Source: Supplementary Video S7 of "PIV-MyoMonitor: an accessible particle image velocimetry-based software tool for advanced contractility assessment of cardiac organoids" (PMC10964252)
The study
The authors built open-source software that measures contractility from videos of beating heart-cell models. It uses particle image velocimetry, which matches small image windows between consecutive frames to calculate displacement velocity.

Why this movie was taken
It is an example of the software's final combined output for one cardiac organoid grown from human induced pluripotent stem cells (probably line C2N3, day 30, no drug). Right: the original transmitted-light video of the organoid, without a fluorescent marker. Left: the post-processed plot of mean displacement velocity (µm/s) against time (s), without numbers on the axes. Red circles mark points assigned as contraction peaks, green circles relaxation peaks, and blue circles start and end points; peaks are numbered. A vertical green bar marks the current time on the plot. Frame interval and spatial scale are not given.

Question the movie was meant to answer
How does the organoid move over time, and do the marked points on the plot correspond to movement visible in the video?

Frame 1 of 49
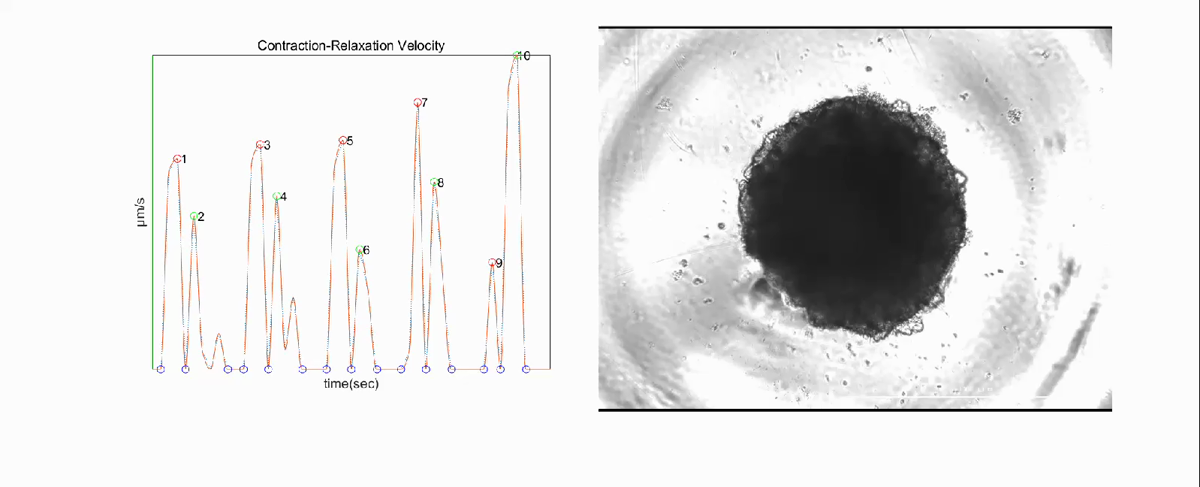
The organoid is a compact ball of human cells, probably spontaneously beating cardiomyocytes mixed with some non-muscle cells, as in other stem-cell-derived heart organoids. In such tissue, pacemaker-like cells depolarise, and gap junctions pass the action potential from cell to cell. Calcium entering through L-type channels triggers more release from the sarcoplasmic reticulum, and myosin pulls on actin so the whole ball shortens. Pumping calcium back (SERCA) and out (the sodium-calcium exchanger) lets the tissue recoil.

Each beat should therefore produce two bursts of speed, one inward and one outward, with near-zero speed at rest and again at full shortening. The plot shows five such pairs, so the tissue beats repeatedly without drug. In the first four the contraction peak is higher; in the last, peak 10, labelled relaxation, far exceeds peak 9, so that assignment needs checking against the tissue.

The organoid is probably now in its resting, diastolic state: the time bar sits at the start, before the first marked onset. Its core is too thick to transmit light, so individual cells cannot be followed there. The rim, with loose, translucent cell clusters and blister-like protrusions, offers the texture that will reveal movement.

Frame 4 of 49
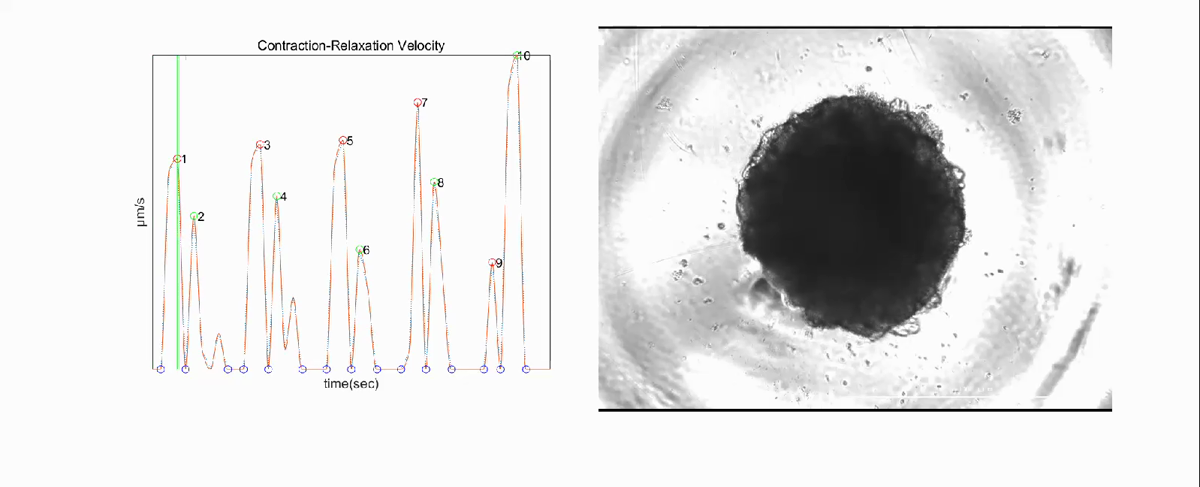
The organoid is now contracting for the first time in this movie. It stays essentially still through the marked onset, then moves between the last two frames, as the time bar reaches contraction peak 1. Most of this movement is shared by the whole rim: the flank with the prominent blister is pulled inward, the opposite flank moves outward, and the cells at the top and bottom slide sideways the same way. The shift is slight, nearly two percent of the radius. The debris stays put, so the organoid itself is being rocked; the field is not drifting.

A smaller, uneven part remains once the shared shift is set aside, so the tissue also changes shape. Myosin is probably pulling more strongly on one side, which would displace a lightly anchored ball as well as deform it. Uneven cardiomyocyte distribution or a tilt out of the focal plane could both explain this. The outline hardly shrinks, which qualifies my earlier picture of the whole ball shortening inward.

Peak 1 thus coincides with real tissue movement. The curve is already steep one frame before the tissue visibly moves, perhaps because each speed comes from a pair of frames.

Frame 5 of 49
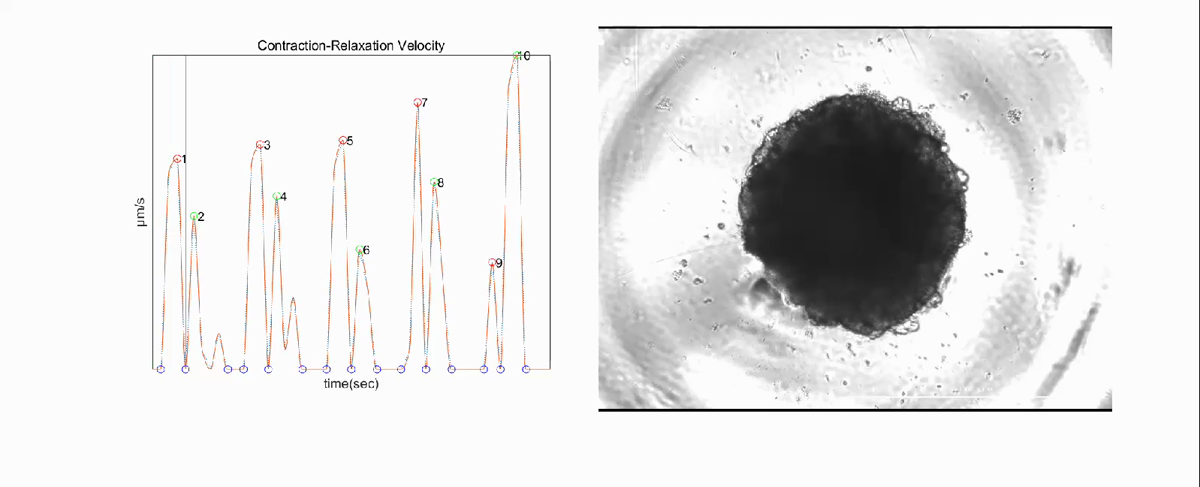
The organoid is still moving as the time bar reaches the marked end of contraction, where the plot reads zero. The flank with the prominent blister moves outward, past its resting position: its loose cell fringe opens, and a small rounded protrusion now stands clear of the margin. The opposite flank shifts back inward and the lower edge is pulled toward the core, while the total outline hardly shrinks. The sideways shift of the previous step is therefore undone, but the tissue is not back at rest: upper and blister-side cells stand outward and lower cells inward.

Two explanations fit. If each plotted speed describes movement to the next frame, peak 1 belongs to this interval and the tissue is still contracting. That would also explain why the curve rose one frame before the first movement. Force may still be building in muscle-rich tissue, which then pushes or drags softer tissue along a curved path. Alternatively, the flank pulled in earlier is already recoiling as calcium leaves the cytosol, and the mark comes slightly late. The tissue's distance from its resting shape favours the first reading.

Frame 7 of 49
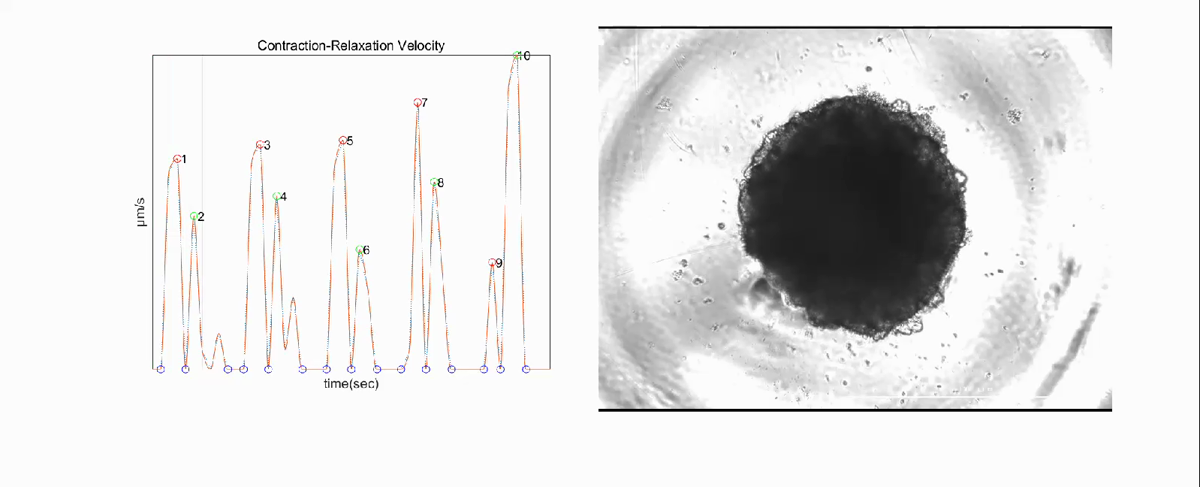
The organoid recoils from its first contraction. The flank with the blister and the upper rim slip back inward, the small rounded protrusion merges into the margin again, and the lower edge moves outward. About three-quarters of the displacement from rest is undone within this one interval. The return does not retrace the sideways first step of the contraction, so the rim follows a loop, perhaps because different regions gain and lose force at different times.

The interval before it shows no movement at all, even as the time bar reaches relaxation peak 2. It should not be read as tissue holding its shortening: another recording of this organoid repeats image frames about every third frame, even in mid-contraction, and this is probably such a repeat.

The return begins only after the bulge of the blister flank, so the tissue was probably still contracting at the last note. Each plotted speed then describes movement to the next frame, and peak 2 matches a real relaxation, shown one frame late. Calcium is probably falling as SERCA and the sodium-calcium exchanger remove it, so myosin lets go of actin and stretched matrix and cells spring back. Calcium itself is not visible here.

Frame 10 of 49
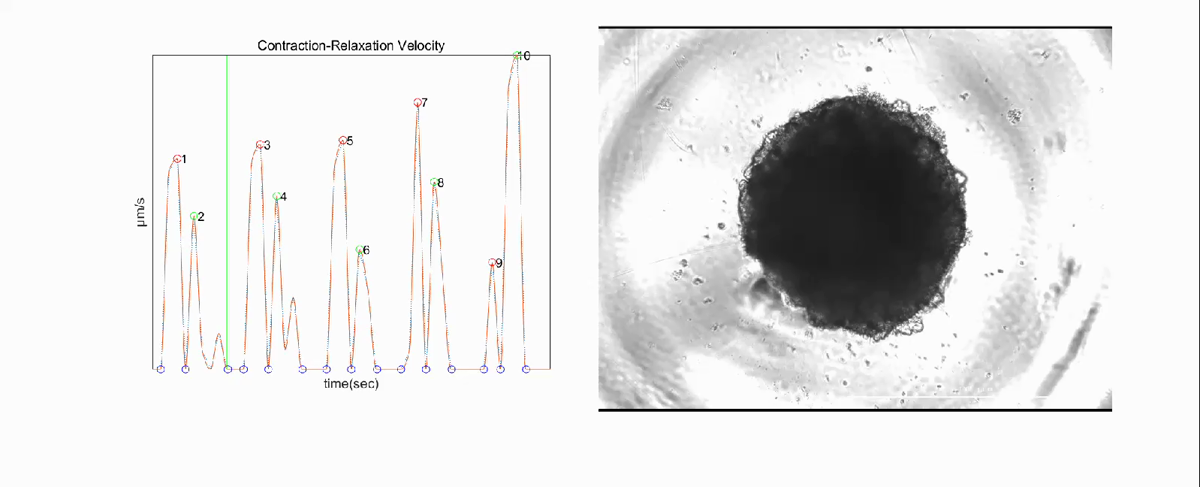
The organoid has finished its first beat and is resting. The loose cells at the top, the small blisters and the lower edge settle only very slightly after the recoil, so most of the relaxation was over within about one frame interval. The time bar now reaches the mark that closes the beat, and the tissue agrees with it.

The small unnumbered bump just before this mark has no counterpart at the margin. It coincides with a refresh of the whole image, seen in the empty medium as well as over the organoid, and the matching velocity map places it as scattered points in the dark core. It is therefore probably not late recoil, and the software did not count it as a peak.

During this rest, calcium is probably falling toward a level at which troponin blocks most myosin binding. Stem-cell-derived cardiomyocytes often have little inward-rectifier potassium current (PMC4315032), so in the pacing cells HCN current and sodium-calcium exchange can slowly depolarise the membrane toward the next beat. That electrical build-up would not be visible here.

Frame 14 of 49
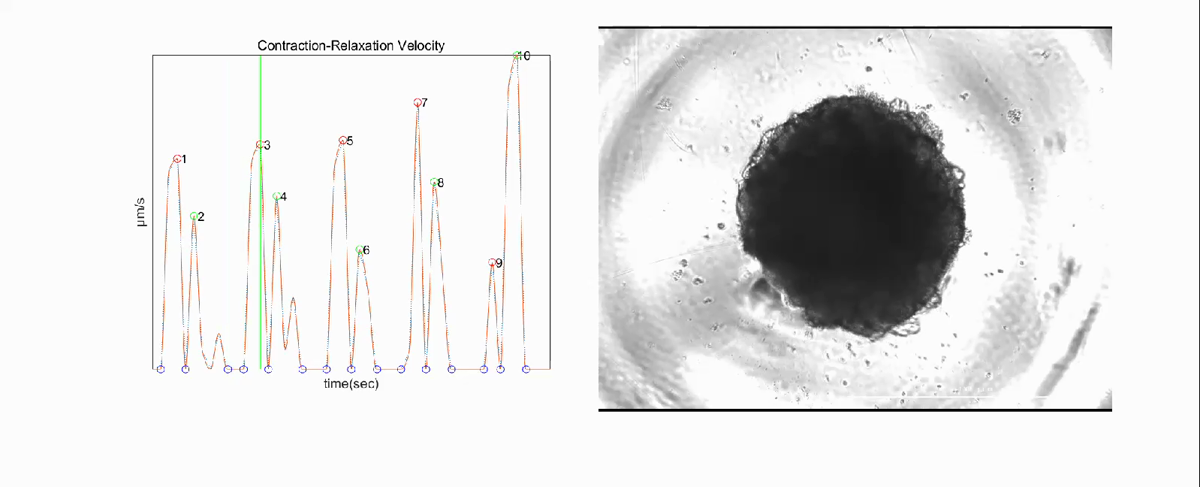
The organoid starts its second beat after a rest of about three frames, in which the rim cells keep the same shape. Between the last two frames the flank with the prominent blister is pulled inward, the opposite flank moves outward, and the top and bottom slide sideways with them, while the fringe on the lower edge flattens. The time bar is at contraction peak 3, so this mark matches real movement.

The direction and size closely match the first beat, so the same regions probably pull each time. That favours a fixed arrangement of cardiomyocytes and a stable activation route over a chance shift in focus, although a repeated tilt of the tissue remains possible. The movement again appears one frame after the curve begins to climb, supporting the one-frame offset.

Peaks 1 and 3 are about ten frames apart, nearly the same as 3 and 5, suggesting a regular pacemaker. Another recording of this organoid is labelled 11 frames per second; at that rate a beat takes about 0.9 s. Calcium has probably just risen again: in stem-cell-derived cardiomyocytes it peaks in about 0.1 s (PMC9031802), roughly one frame here.

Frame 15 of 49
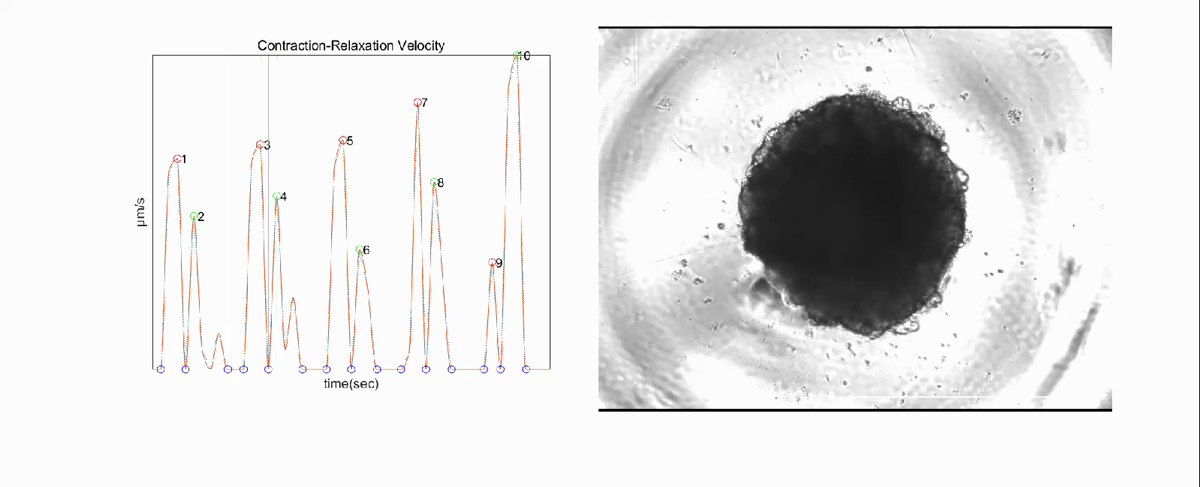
The organoid is still contracting in its second beat, although the time bar has reached the mark that closes this contraction and the plot reads zero. The flank with the prominent blister moves outward and its small rounded protrusion stands clear of the margin again, while the opposite flank shifts inward and the lower rim is pulled toward the core. The debris stays in place.

This repeats the late step of beat one, down to the same protrusion and nearly the same distances, so the curved path, first sideways and then toward the upper and blister side, is probably a stable property of this tissue. Cardiomyocytes in some regions may build force a little later, or hold it longer, and push or drag softer rim cells; the blister itself is probably carried passively. Because much of the movement is shared by the whole rim, a slight tilt or twist of the ball could look similar. How many steps the path seems to have depends on when the camera samples it.

Movement at a plotted zero again supports the one-frame offset. If it holds, recoil should follow after relaxation peak 4.

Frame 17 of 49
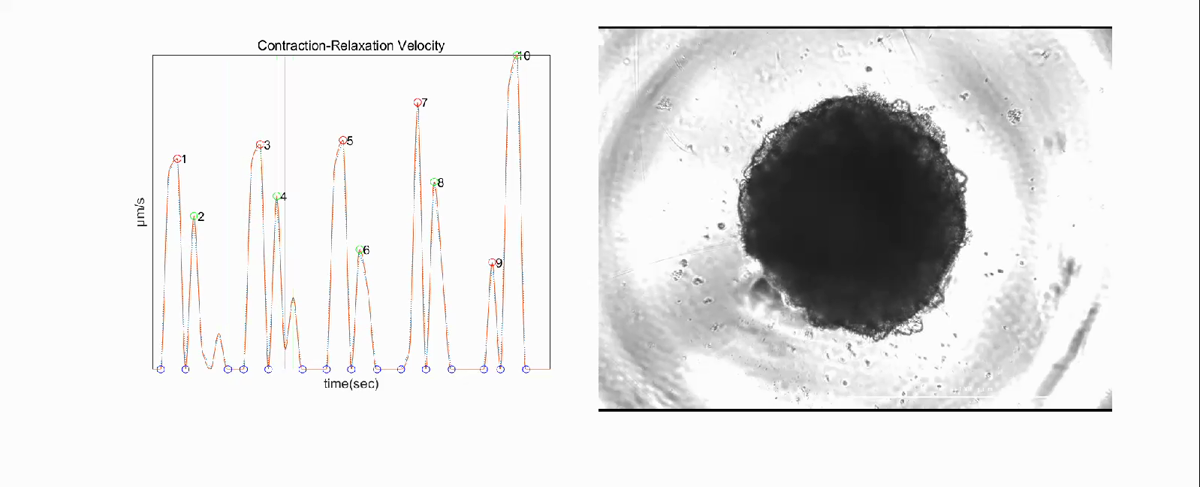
The organoid recoils from its second beat. After one frame that merely repeats the previous image, the small rounded protrusion sinks back into the margin, the flank with the prominent blister and the upper rim slip inward, and the lower edge moves outward. About four-fifths of the displacement is undone in this single interval. Peak 4 therefore matches a real relaxation, again seen one frame late.

The recoil follows the same route as in beat one, which suggests that elastic matrix and cell-cell attachments return the tissue along a fixed path. That path again differs from the contraction's, with no sideways first step. Cardiomyocytes are probably clearing calcium now, so thin filaments switch off and myosin detaches.

The plot falls to a trough without reaching zero, which fits a small remaining displacement of the rim. The second, smaller bump that follows in the curve resembles the one after beat one, which the margin did not support as recoil.

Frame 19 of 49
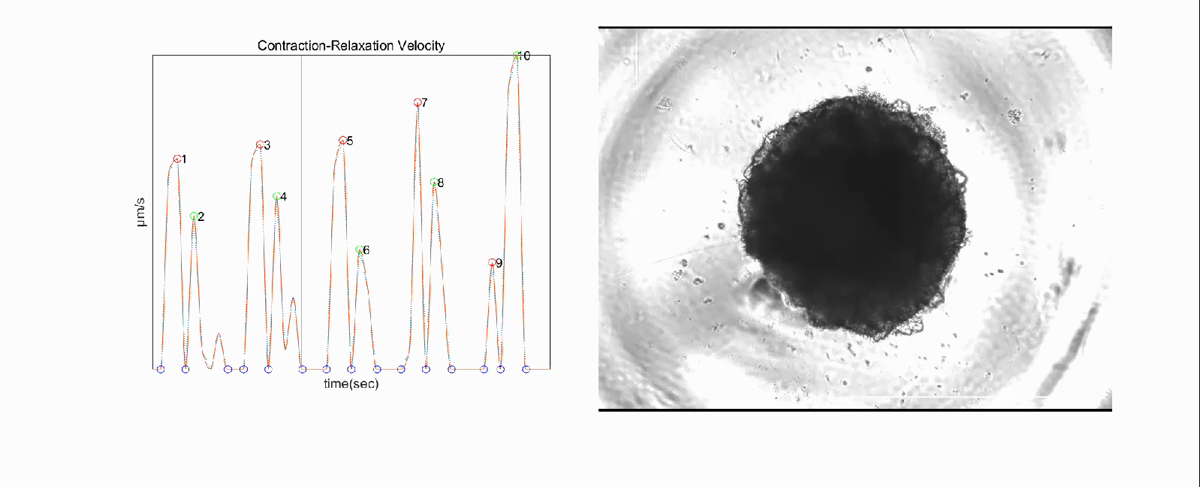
The organoid has essentially finished relaxing from its second beat and is back at rest. Its loose rim cells, the prominent blister and the lower edge settle only very slightly over both intervals, and the time bar now reaches the mark that closes the beat.

The small bump in the curve is therefore not supported as late regional relaxation. It again falls where the whole image, including the empty medium, is refreshed, and the matching velocity map puts it as scattered points in the featureless core while the rim is nearly still. The software leaves it unnumbered, and the tissue gives no reason to count it as a separate contraction.

Most recoil thus again fits within about one frame interval, so cross-bridges probably released quickly compared with the time between beats. Low force now lets the elastic tissue hold its resting shape, while pacing cells probably drift toward threshold. The flat curve predicts about three still frames before the next onset.

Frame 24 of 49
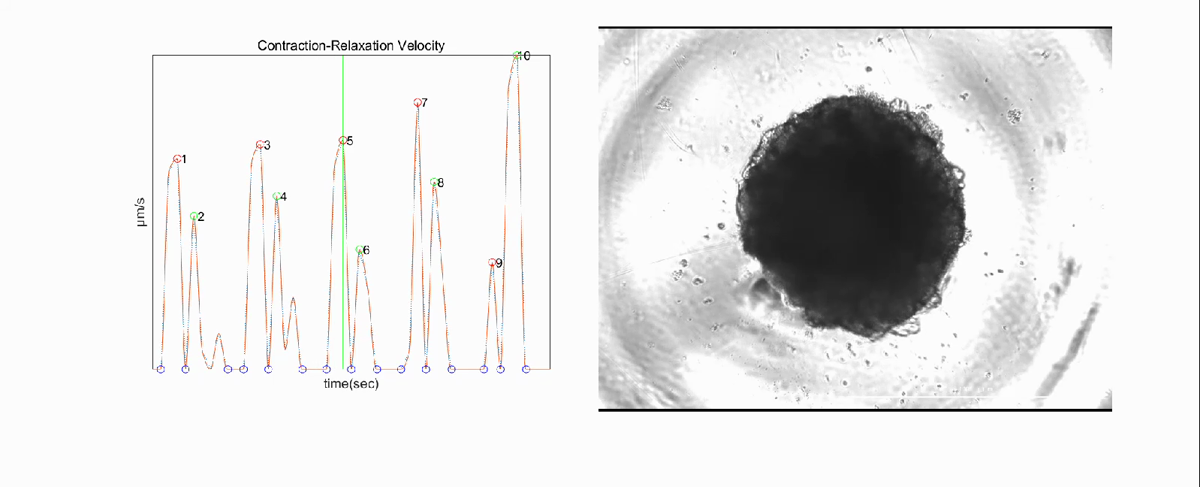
The organoid begins its third beat after the still rest the flat curve predicted. Its rim cells hold their shape through the marked onset and one frame beyond. In the last interval the flank with the prominent blister is pulled inward, the opposite flank moves outward, the top and bottom slide sideways with them, and the fringe on the lower edge flattens. The time bar is now at contraction peak 5, which therefore matches real movement, again one frame after the curve starts to rise.

This first step has now appeared three times at ten-frame spacing, with much the same regional pattern. A single dominant pacemaker region and a stable conduction route probably set both, though a repeated tilt still cannot be excluded.

Calcium is probably high now, with myosin cycling on actin. If the sequence holds, the late bulge of the blister flank comes next. Peak 6 is lower than peaks 2 and 4 and falls away more gradually, so the recoil may be gentler or spread over more frames.

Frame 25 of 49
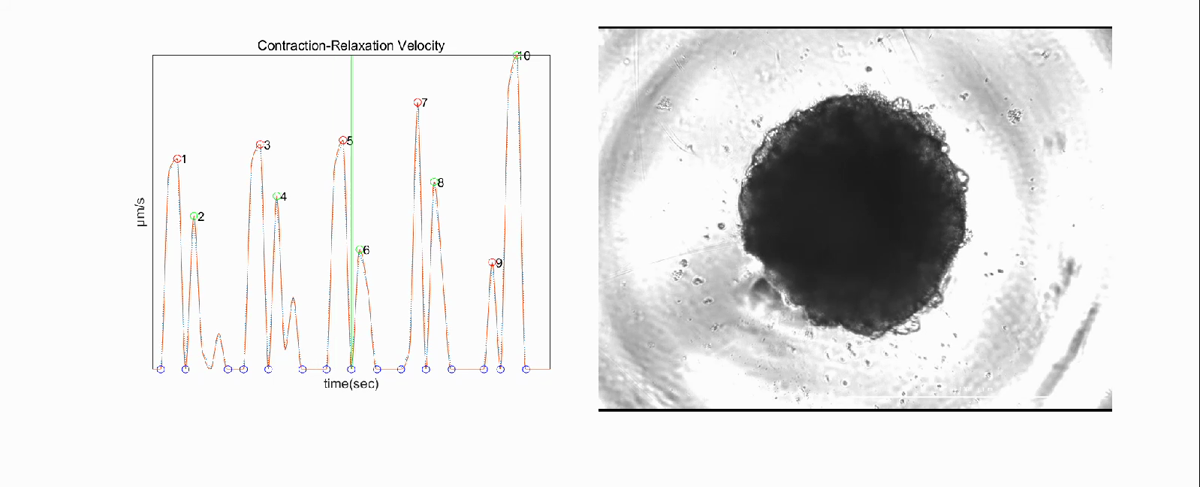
The organoid is still contracting in its third beat, and the predicted late step arrives. The flank with the prominent blister moves outward, the small rounded protrusion stands clear of the margin, the opposite flank shifts inward and the lower rim is pulled toward the core. Three beats have now ended this way, so the sequence is a stable property of this tissue.

I suggested that some regions might build force later, but slow conduction is an unlikely reason. In monolayers of human stem-cell-derived cardiomyocytes, activation travels at about 20 cm/s (PMC5570338); even much slower conduction would cross a small organoid well within one frame, about 0.09 s if the rate labelled on another recording applies. This step is more likely the later part of one twitch, in which cross-bridges keep building force and stiffer, muscle-rich regions displace softer rim cells.

The plot reads zero during this movement, again fitting the one-frame offset. Recoil should follow after relaxation peak 6.

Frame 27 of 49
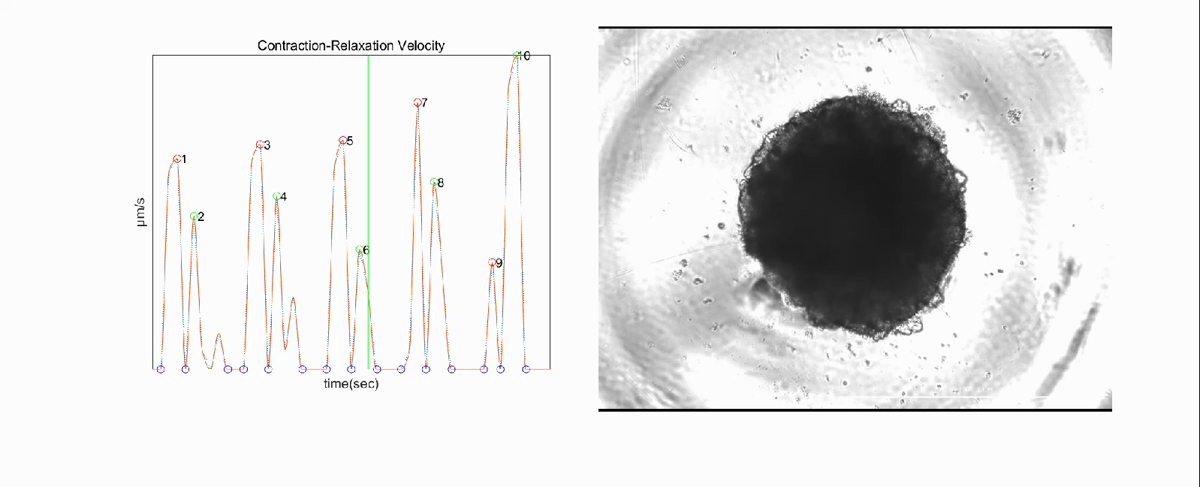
The organoid recoils from its third contraction. After a frame that repeats the previous image, the small rounded protrusion sinks back into the margin, the flank with the prominent blister and the upper rim slip inward, and the lower edge moves outward. About three-quarters of the displacement is undone in this interval. Peak 6 therefore marks real relaxation, seen one frame late as before.

The frame without movement is no evidence that active force is balancing elastic resistance, because no new image of the tissue seems to have been taken. Falling calcium probably now lets cross-bridges detach faster than they form, and stored strain drives the return.

Peak 6 is lower than peaks 2 and 4, and the rim indeed travels slightly less far here, having started from a position a little nearer rest. The lower speed does not by itself show weaker relaxation. The plot is still well above zero, which predicts some further settling in the next interval.

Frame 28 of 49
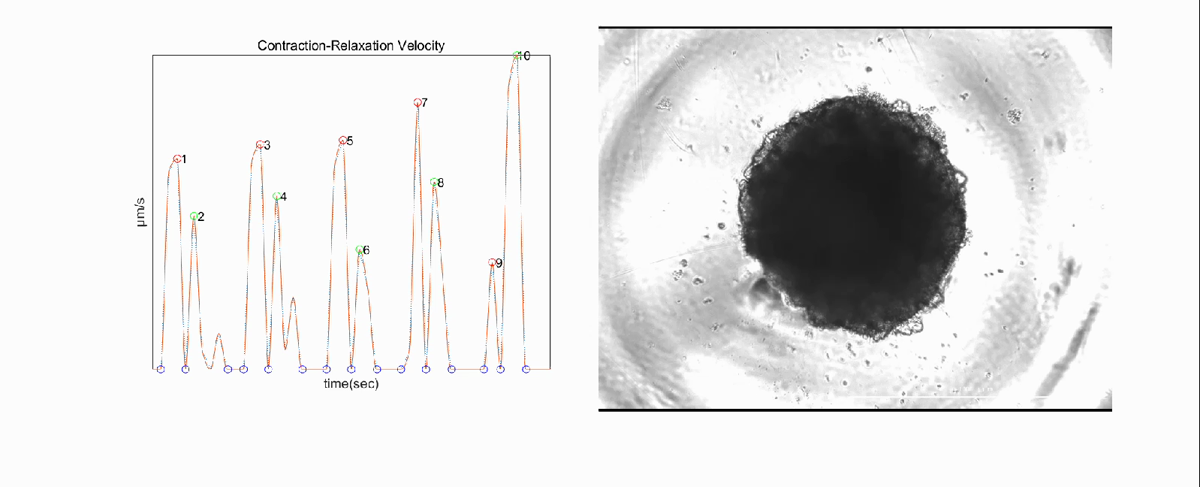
The organoid has essentially finished relaxing from its third beat. The rim settles only slightly more, by about the same small amount as after the first two recoils: the upper flank moves a little inward and the lower edge a little outward. This is much less than the curve suggests.

The shoulder that broadens peak 6 falls where the whole image, including the empty medium, is refreshed, and the matching velocity map places most of it as scattered points in the opaque core. It is therefore probably not tissue movement. The lower, broader peak 6 does not show that relaxation was slower: as in the first two beats, most of the visible return took about one frame interval. With so few speed samples per relaxation, where they fall in the recoil could also change the peak's height.

Many cross-bridges have probably detached and calcium is falling toward its resting level, leaving the elastic tissue near its resting shape. The time bar is not visible in this frame, but its earlier pace would put it near the mark that closes the beat, which fits this near-stillness.

